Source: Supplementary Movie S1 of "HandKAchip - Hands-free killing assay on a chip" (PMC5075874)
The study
The authors build a microfluidic chip that holds adult C. elegans in a constant flow of pathogenic bacteria. A microscope images the chip automatically, so that survival and other aspects of infection can be measured without handling the worms.

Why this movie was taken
It illustrates the basic assay. Wild-type adults in one chamber are exposed to Pseudomonas aeruginosa PA14, suspended in SK medium and flowing through the chip at 25 °C. Imaging is transmitted-light bright-field, with no fluorescent marker; worms are seen by their darkness against the background. The small circles are a hexagonal array of micro-pillars that lets worms crawl. Worm-filters at the top and bottom ends of the chamber are designed to hold adults while letting progeny, bacteria and liquid pass. With the 2.5x objective a chamber takes three images, so each frame is probably stitched from tiles. One frame per hour, shown at 10 frames per second; no clock or scale bar is visible in the frames supplied, and the time of the first frame after exposure is not stated.

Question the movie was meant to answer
How do the worms' appearance, position and movement in the chamber change, if at all, during exposure to PA14?

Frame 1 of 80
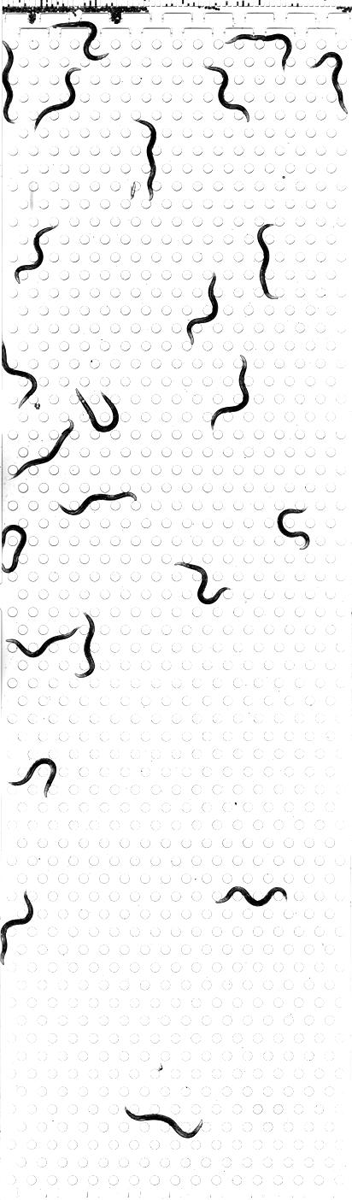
About two dozen adult hermaphrodites share the chamber, their S-shaped postures suggesting active muscle and motor circuits. In *C. elegans*, motor neurons contract dorsal and ventral body-wall muscles in alternation, sending bends along the body that can push against the pillars for thrust. A single still cannot prove movement, but these alternating bends, along with a few deep, hairpin-like turns, fit crawling and reorienting animals better than limp or rigid ones.

The worms are well-fleshed and dark through the mid-body, where the granule-packed intestine and probably egg-filled gonad block light; the tapered head and tail, with less of this tissue, stay clear. Few if any obvious larvae lie between the pillars, so little brood has accumulated.

The pharynx pumps in and grinds bacteria as food, but here the food is PA14. In other work, bacteria that survive grinding colonise the gut over days, while the intestine mounts defences including the PMK-1 p38 pathway. The experiment asks how long the animals keep their form and movement under this load. No visible damage is evident yet, though the time since exposure is unknown. Worms are denser toward one end, a baseline for later redistribution; one frame cannot separate flow, loading and choice.

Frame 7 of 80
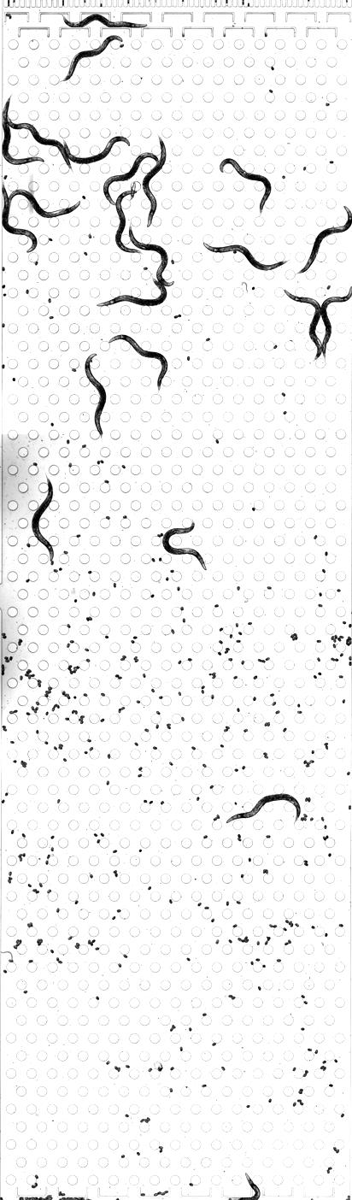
The adults are feeding a new generation into the chamber: over these six hours, small dark ovals far shorter than an adult, almost certainly eggs, rise from a few to about 250. Vulval muscles expel embryos in bouts driven by the serotonergic HSN motor neurons, so this output suggests that reproduction and its motor circuit still work under PA14. Two thin, pale, hooked forms about a sixth of adult length, one among the adults and one among the eggs, are probably newly hatched L1 larvae. Hatching this soon suggests embryos already well advanced when the recording began.

Adults and eggs separate. After spreading along the chamber at first, most adults gather toward the upper end, while eggs collect in its middle and lower parts, where few adults remain. Passive eggs are probably carried by the flow and caught among pillars, while adults hold position or crawl upstream; the flow direction isn't shown, so attraction to that end is also possible.

Adults change place and posture from hour to hour, confirming active movement. The exception is one at the lower filter, whose visible part barely shifts and may be trapped. I see no clear deaths.

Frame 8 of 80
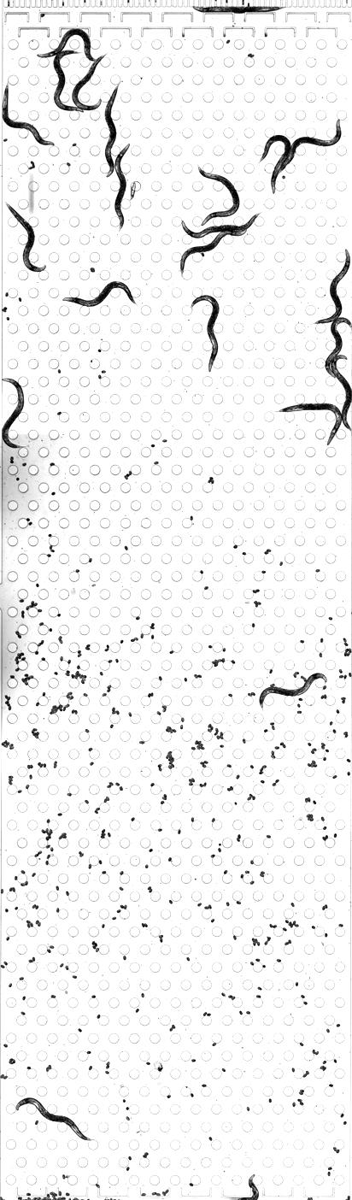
The adults still crawl vigorously, rearrange within the hour and keep laying. Nearly all remain toward the upper end, some bodies touching or crossing, and one lies along the upper filter. Another now sits near the lower end, where open space lay an hour ago, so the upper gathering is a bias in a mobile population rather than confinement. Their smooth bends and dark mid-bodies give no sign that PA14 has impaired muscle or tissue. The animal at the lower filter again shows only a nearly unchanged tip, so it is probably still caught.

The eggs in view increase by more than sixty, a net gain of nearly three per adult in an hour, so the egg-laying circuit is still active in the population. The gain lies mainly in the middle of the chamber, below most of the adults; there are few eggs among the adults themselves, and a row still lines part of the lower filter. This favours flow from the upper to the lower end, with adults holding upstream and laying eggs that wash down, though the flow itself is not visible.

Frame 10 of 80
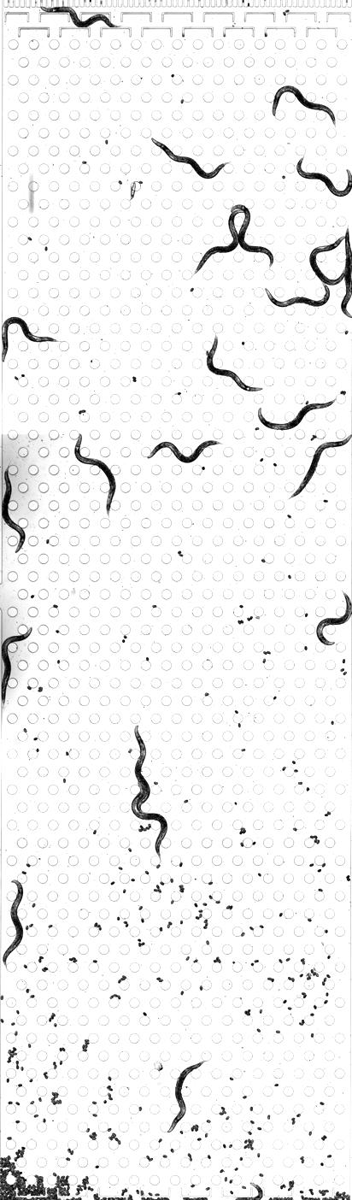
The brood is being swept toward the lower filter while the adults stay mobile. The band of eggs retreats down the chamber, leaving the middle sparse, and in the second hour eggs pack several deep into one corner of the filter. Flow dragging passive eggs between pillars, with occasional snagging, would produce this and strengthens the case for flow toward that end. The filter is meant to pass progeny, so the pile may reflect local clogging or slow passage. Fresh laying isn't refilling the upper region, but with washout I can't tell whether laying has slowed.

The adults now spread into the middle and lower chamber, though most remain in the upper half. Their changing bends and crossings argue against paralysis, and I see no sign of PA14 disease. The tip at the lower filter changes its curl, so that animal is probably alive but caught.

A small pale form among the upper adults has stayed fixed against the same pillar for hours, so it is debris rather than a larva.

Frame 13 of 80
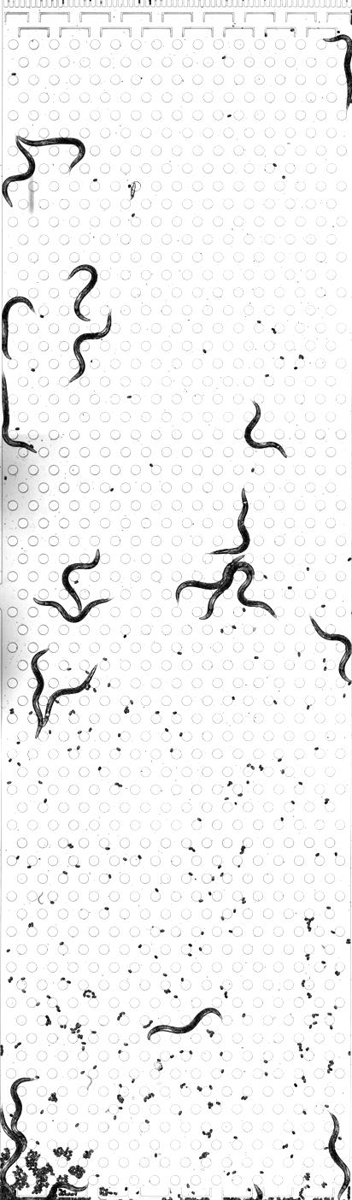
The adults remain mobile and the first larvae are hatching around them. They bunch toward the upper filter, then largely leave it, with many now in the middle and a few at the lower end. Such hourly reversals argue against weakened animals simply being swept downstream, and their bodies stay dark and curved, with no clear sign of PA14 damage. The tip of the adult caught in the lower filter is gone within an hour, so it either worked free or slid deeper.

A few eggs lie among the upper adults, including a small cluster gone an hour later, while the numbers in the middle hold roughly steady despite washout. That turnover is consistent with continued laying upstream, with HSN-driven vulval muscles still working, though drifting eggs could look the same.

The egg pile in the lower corner breaks into loose clumps as adults lie in and beside it. Their movement probably dislodges eggs, though shifting flow could too.

At least two thin, pale, curved forms, about a sixth of adult length, lie low in the chamber, one of them near the lower corner. Their size and tapered shape fit L1 larvae. At 25 °C, eggs typically hatch roughly half a day or less after laying, so eggs seen in the first hours could now be hatching.

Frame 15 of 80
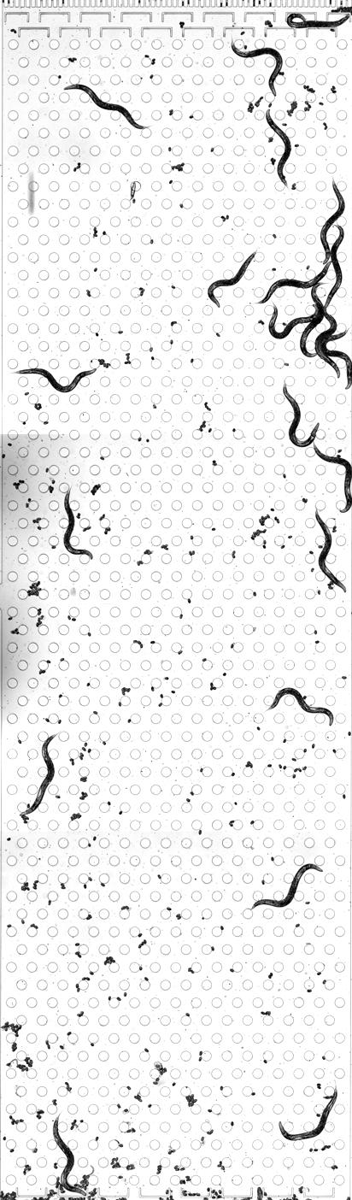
The eggs are probably displaced in bulk in the last hour, while the adults keep crawling. In the first hour the upper chamber stays nearly egg-free and the lower-corner pile shrinks. In the second, most of the remaining pile vanishes and egg clumps appear along the whole chamber, even near the upper filter and far from any adult. Eggs cannot move themselves, and laying alone would not explain the pile's simultaneous loss, so a transient backflow or flush probably carried clumps upward. Some fresh laying may also contribute: two dozen healthy adults could add many eggs per hour. Since flow can return eggs upstream, eggs found there do not by themselves prove fresh laying.

The adults tangle near one side wall, then an hour later near the opposite wall higher up, while others lie singly throughout. One is folded within the upper filter, driven by flow or its own crawling. Curved, dark bodies still argue against paralysis or PA14 damage.

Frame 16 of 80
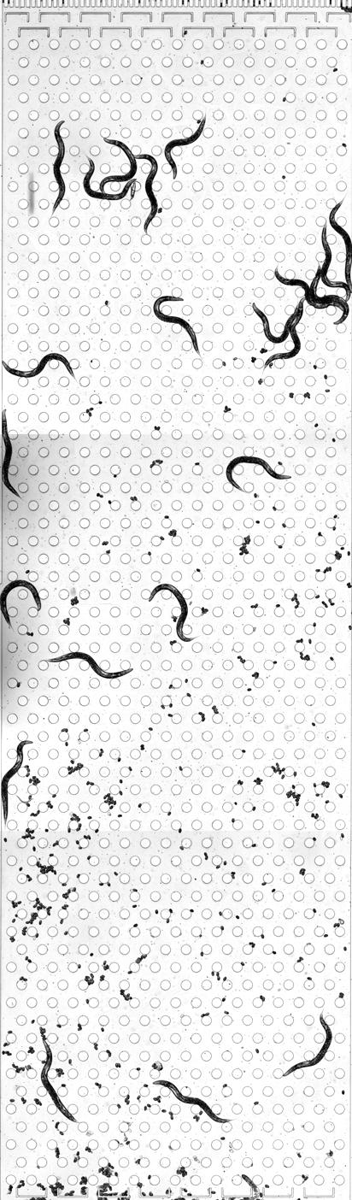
Eggs are moving back down the chamber while the adults keep repositioning themselves. The upper chamber, scattered with eggs an hour ago, is now almost bare, and eggs are denser in the lower half and at the lower filter. This fits flow resuming toward that end and supports my guess that the upward displacement was brief.

A few small egg clumps lie just below two crossing adults, near the upper edge of the egg field. *C. elegans* lays in bouts, so these may be fresh, though drifting eggs can also gather there.

Several adults now gather high in the chamber, and a tangle persists against the side wall in a new arrangement. With pillars and a wall to push on, adults can probably hold against the flow there. The animal folded in the upper filter has left it, either back into the chamber or out through the filter. Bodies stay dark and bent, with no clear deaths or PA14 damage.

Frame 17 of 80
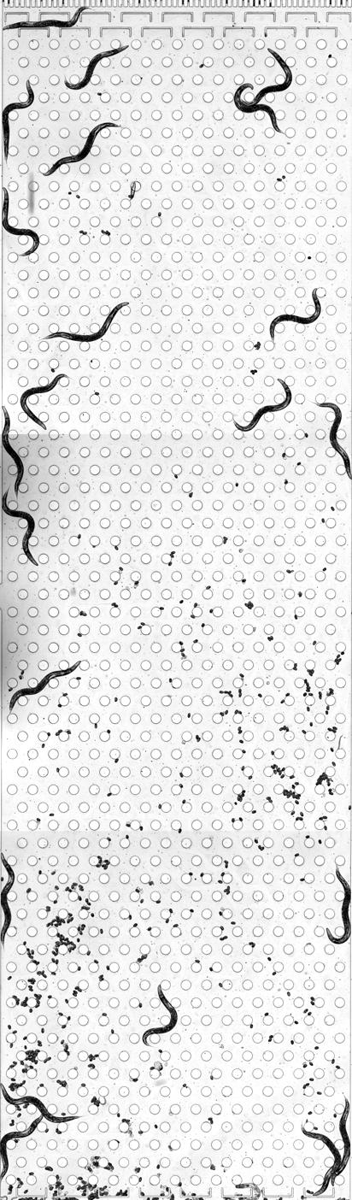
The adults disperse within the hour, so the tangle against the side wall was a temporary contact between mobile animals rather than a knot of sick ones. Most now lie singly, many along both side walls. Flow is usually slowest beside a wall, and contact guides crawling, so the walls may help animals hold position; chance is also possible. One adult again lies along the upper filter, while a few reach the lower corners, and their deep, changing bends still show working body-wall muscle and no clear PA14 damage.

The egg field continues to drift down. The dense patch near one wall now sits lower, while that near the opposite wall stays at about the same level and thickens, so eggs travel unevenly, probably slowed by pillars and crawling adults. A few single eggs and small clumps lie upstream among adults, consistent with renewed laying, though snagged stragglers would look the same. A thin, pale larva lies at the side wall beside the middle egg patch, so the brood is still hatching or lingering among the pillars.

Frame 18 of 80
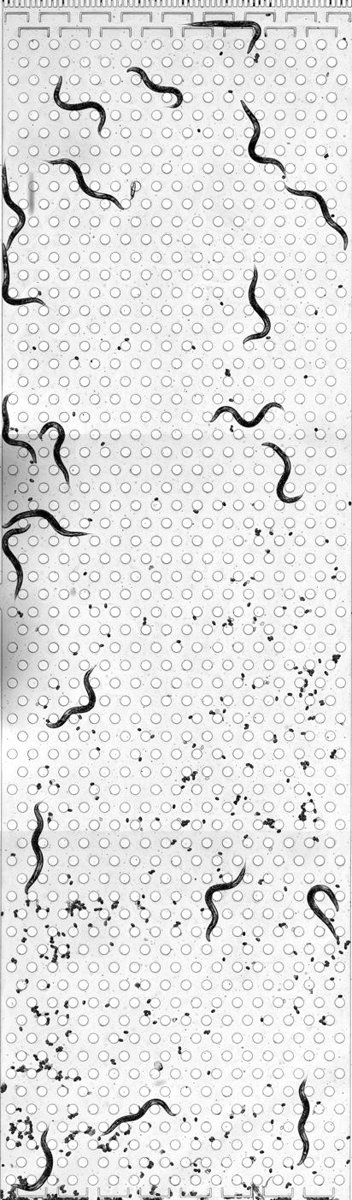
The adults keep crawling while the eggs among them are exchanged rather than simply lost. The singles and small clumps that lay among the upper adults an hour ago are gone, including one lodged against the pale, fixed debris, yet about as many eggs lie at new places in the upper half. Since snagged eggs can clear within an hour, new ones appearing upstream are probably recent arrivals. A few dark specks now sit beside the adult bent through the upper filter, and lone eggs lie near other adults. These fit continued laying balancing washout, though another brief backflow could also deliver eggs.

Lower down, the dense patches have thinned or rearranged rather than vanished, so pillars probably still slow the eggs' passage.

Most adults have left one side wall, while several remain along the other, so my suggestion that walls help adults hold position now looks weaker. Roughly the same number of adults remain, dark and sinuous or hooked, with no clear paralysis, death or PA14 damage.

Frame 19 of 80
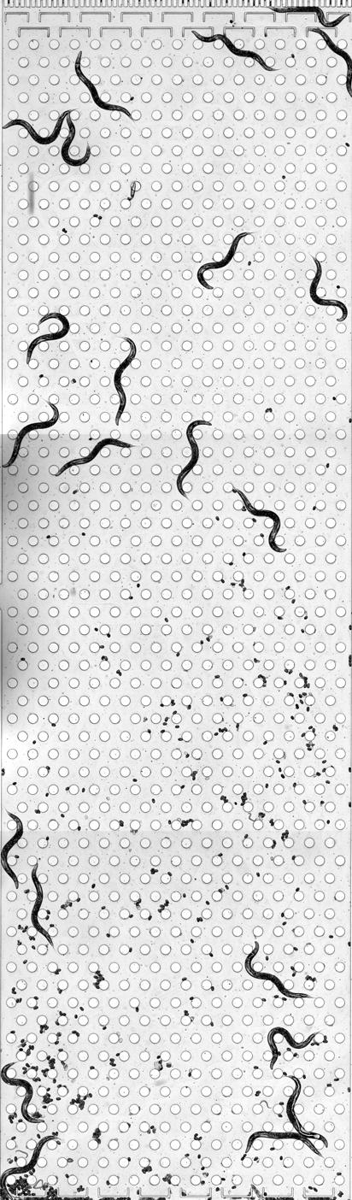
The adults stay mobile while eggs build up again at the lower end and larvae appear among them. The middle patch near one wall thins on its upper side, and eggs now crowd the opposite lower corner, where two adults lie among them. Passive drift toward the filter, slowed by pillars and adult bodies, would explain this. Upstream, only a few scattered eggs remain, so laying probably continues at a low rate or is quickly cleared.

About the same number of adults now split into an upper group and a lower group, leaving the egg-rich middle almost empty. The row along one side wall has broken up into open space, so wall-holding there was temporary. One adult still occupies the upper filter, lying further along it. Smooth, changing bends and dark mid-bodies show no clear paralysis or PA14 damage.

Several thin, pale, curved forms of L1 size lie among the eggs, one in the lower middle and at least two by the crowded lower corner. Eggs laid more than half a day ago should be hatching at 25 °C, so embryos can complete development here. Far fewer larvae than eggs are in view, probably because most slip through the filter, which is built to pass them.

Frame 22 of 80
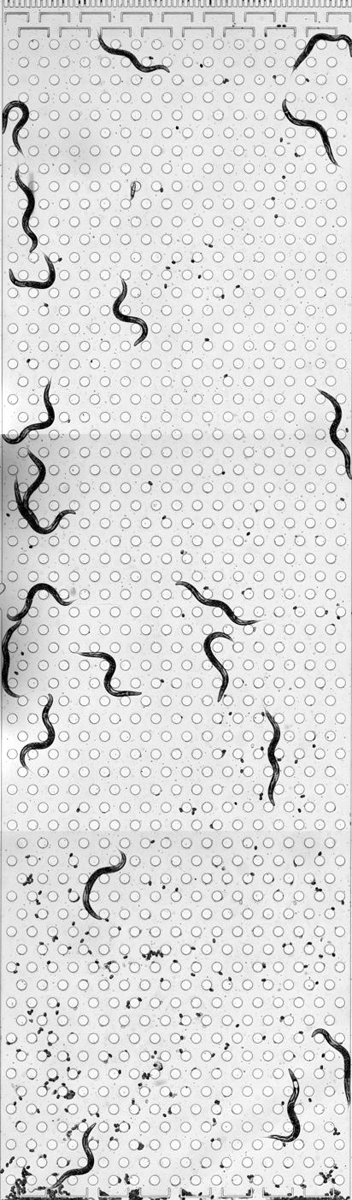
The adults redistribute again, while eggs pass down the chamber faster than new ones replace them. The middle egg field moves down and largely clears over three hours. The pile at the lower filter grows first, then shrinks to a thin fringe, so eggs probably squeeze through despite temporary clogging, perhaps loosened by adults lying there.

In the last hour, a loose group of about half a dozen eggs appears in the upper chamber, less than a body length from an adult. Because the lower eggs weren't displaced upward in bulk, a fresh laying bout is likelier than backflow, suggesting the HSN–vulval muscle circuit still works.

The count stays near 22 adults. The split between upper and lower groups dissolves as animals return to the middle and many gather along one side wall. Bodies remain dark and change bends, with no clear death or PA14 damage.

A hatched L1, thin, pale and roughly a fifth of adult length, lies in the upper chamber an hour before the end, far from the egg piles, and is gone an hour later, so larvae too move or are carried through the pillars.

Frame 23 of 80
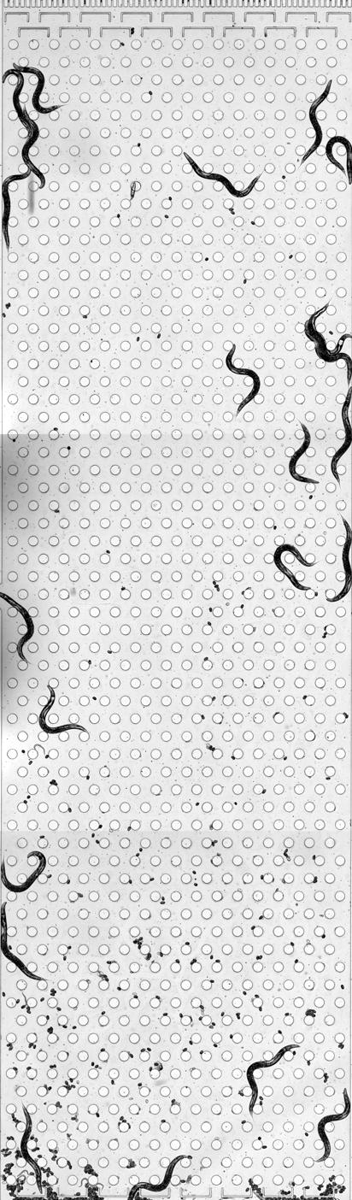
The adults keep crossing the chamber while eggs gather at its lower end. Within one hour the eggs outside the piles stay near 190, but both lower filter corners fill more deeply. With the total hardly changed, eggs reaching the filter are probably being replaced by laying upstream at about the rate they drift down, rather than by a surge of laying; slower passage through a clogged filter would also deepen the corners. The loose group of eggs in the upper chamber has largely gone, as expected if that bout washed down.

Much of the row along one side wall has gone, and several adults now lie along the opposite wall, two of them pressed together. Another tangle forms high in the chamber, and the upper filter is clear. These contacts have formed within the hour and resemble earlier ones that came apart, so they don't suggest sickness. The adult count holds at about 21 or 22, with smooth bends and dark mid-bodies, so I see no clear paralysis, death or PA14 damage.

A thin, pale, curved form near one side wall is probably an L1, and others lie in the lower corner among the eggs.

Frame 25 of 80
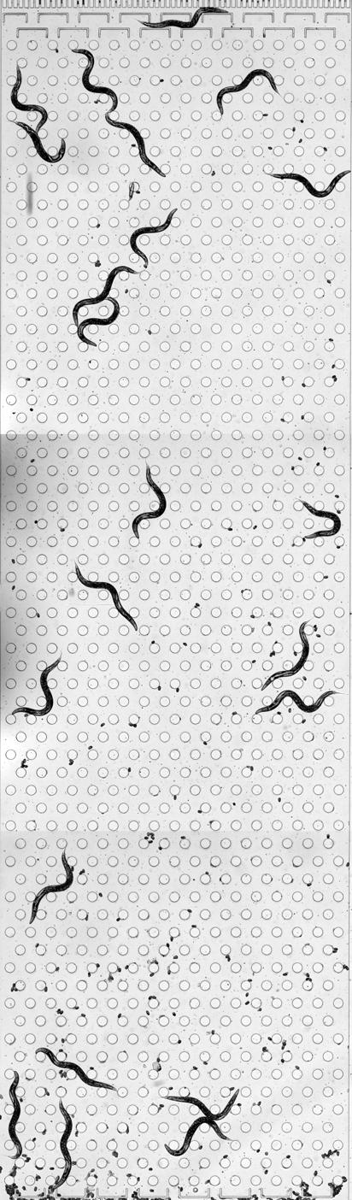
Egg laying probably continues while the lower filter clears. In the first hour, the deep corner piles shrink to a thin fringe and the egg field above thins, so eggs are again leaving faster than they arrive. In the second, about ten eggs, mostly single, appear along one side wall, close to where two adults had been, one bent into a closed hairpin. Others gather high in the chamber, where a few already lay beside an adult. The filter pile shrank before most of these eggs appeared, so laying by passing adults is likelier than backflow, though a small backflow is possible.

Both the tangled pairs and the row along the wall have come apart, supporting my reading that such contacts are temporary. New pairs cross elsewhere, and one adult again lies along the upper filter. I count about 22 adults, all dark and smoothly bent, with no clear paralysis, death or PA14 damage a day into the recording.

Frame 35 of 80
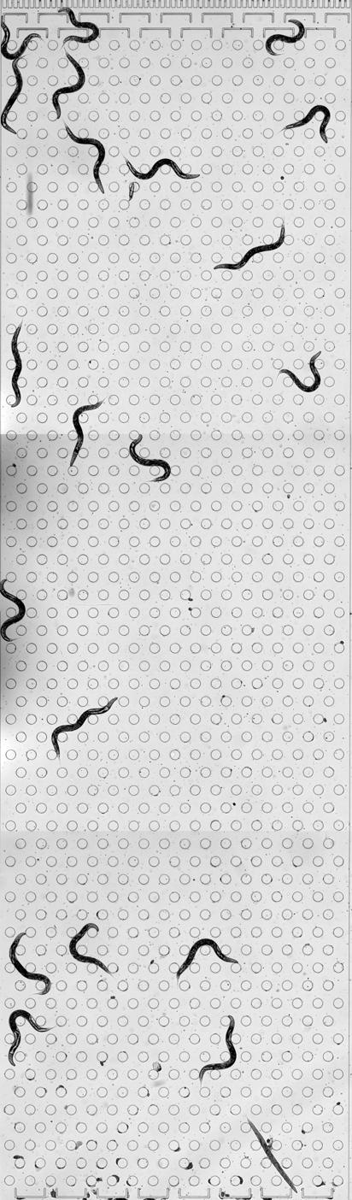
The system shifts from heavy reproduction to very little, and one adult may now have died. Eggs still crowd the lower half at first, then drift down and clear within about five hours. The filter pile shrinks too, and by the end only a sparse remnant remains there and few eggs lie upstream. Flow removes what is already laid, so a field that doesn't refill points to much slower laying. Self-sperm depletion, PA14 stress or eggs held in the uterus could each explain this, and the frames cannot separate them.

About 20 adults still crawl, dark and bent; a tangle of roughly six at a side wall comes apart within an hour. Near the lower filter, however, one adult lies almost straight, thinner and paler than the rest. A similar straight body lay higher up against another worm two hours earlier, so it is probably a carcass drifting with the flow. Straightness and lost body contents fit death, which later immobility would confirm; PA14 is a likely cause, but injury is possible.

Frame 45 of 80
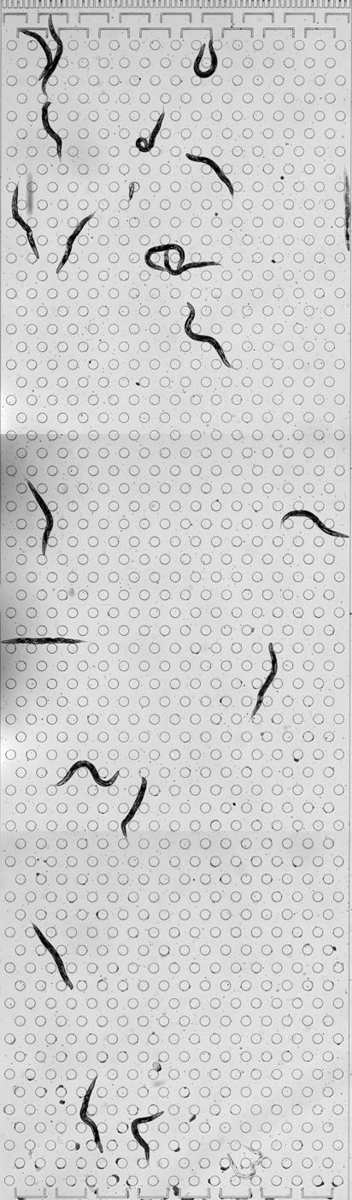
The adults are probably entering physiological decline. Early on, most keep the deep S-bends of coordinated crawling; after about five hours, tight coils and closed loops become common, and by the end many bodies are nearly straight or only shallowly bent. Bends per animal fall from about three to two, and bodies shorten by roughly a tenth. This suggests weaker or poorly coordinated alternation of dorsal and ventral muscle, with an emptier uterus, poor feeding or raised muscle tone perhaps adding to the shortening. PA14 infection is a likely cause, as gut colonisation weakens worms over days in other work, but ageing could contribute. About 20 adults remain, still relocating and mostly upstream, so they are impaired rather than dead. Two exceptions near the end, one straight, mottled and paling high in the chamber and an hour later one against a side wall, may be the same animal and are probably dying.

The suspected carcass at the lower filter folds within two hours, then fades to a crumpled, translucent outline. This strongly supports death: tissue breaks down, probably through autolysis and bacterial digestion, leaving mainly cuticle that flow can bend.

Few new eggs appear, so laying has almost stopped. One larva, about a quarter of adult length and darker than earlier hatchlings, lies mid-chamber, so some progeny are feeding and growing here.

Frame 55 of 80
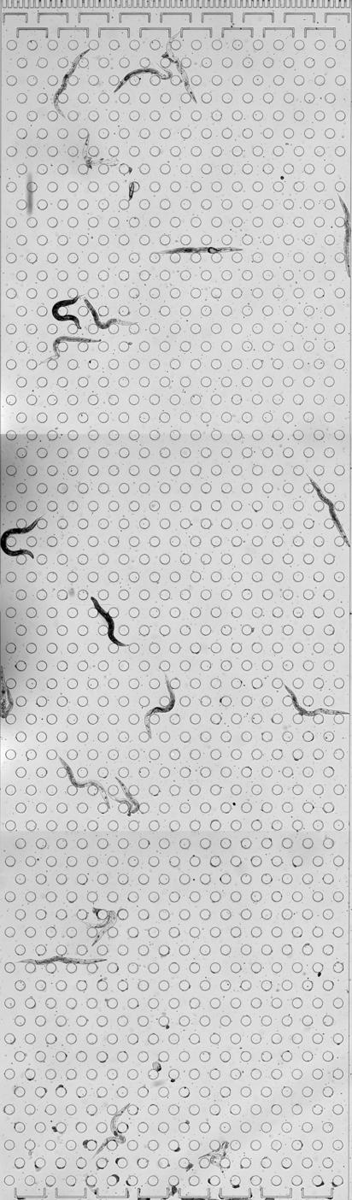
The population is collapsing: within ten hours most adults go from weakly mobile to dead. At first nearly all are dark and still shift position, but by the end about three remain dark and bent, while some 18 bodies are pale or translucent, several of them just crumpled outlines.

Dying appears to pass through contraction. In the first hours several still-dark adults are strikingly short, a few little more than half the usual length, or rolled into compact balls, whereas carcasses soon afterward lie long and pale. In other work, dying worms shorten transiently as a wave of body-wall muscle contraction precedes intestinal necrosis (PMC5863043), which would disperse the light-blocking gut granules; autolysis and bacteria probably finish the job. In the lower-middle chamber one adult holds nearly the same bent posture for the last three hours while paling, first at one end, then along its length, so movement is lost before tissue clears. The carcasses lodge among pillars rather than washing to the filter.

Such clustered deaths fit similarly aged animals reaching a lethal PA14 burden together, though without uninfected controls a chamber-wide stress is possible.

Reproduction has effectively ended, but its products survive: larvae recur among the dying adults, two of them an hour before the end and over a third of adult length. They are younger and were exposed for less time.

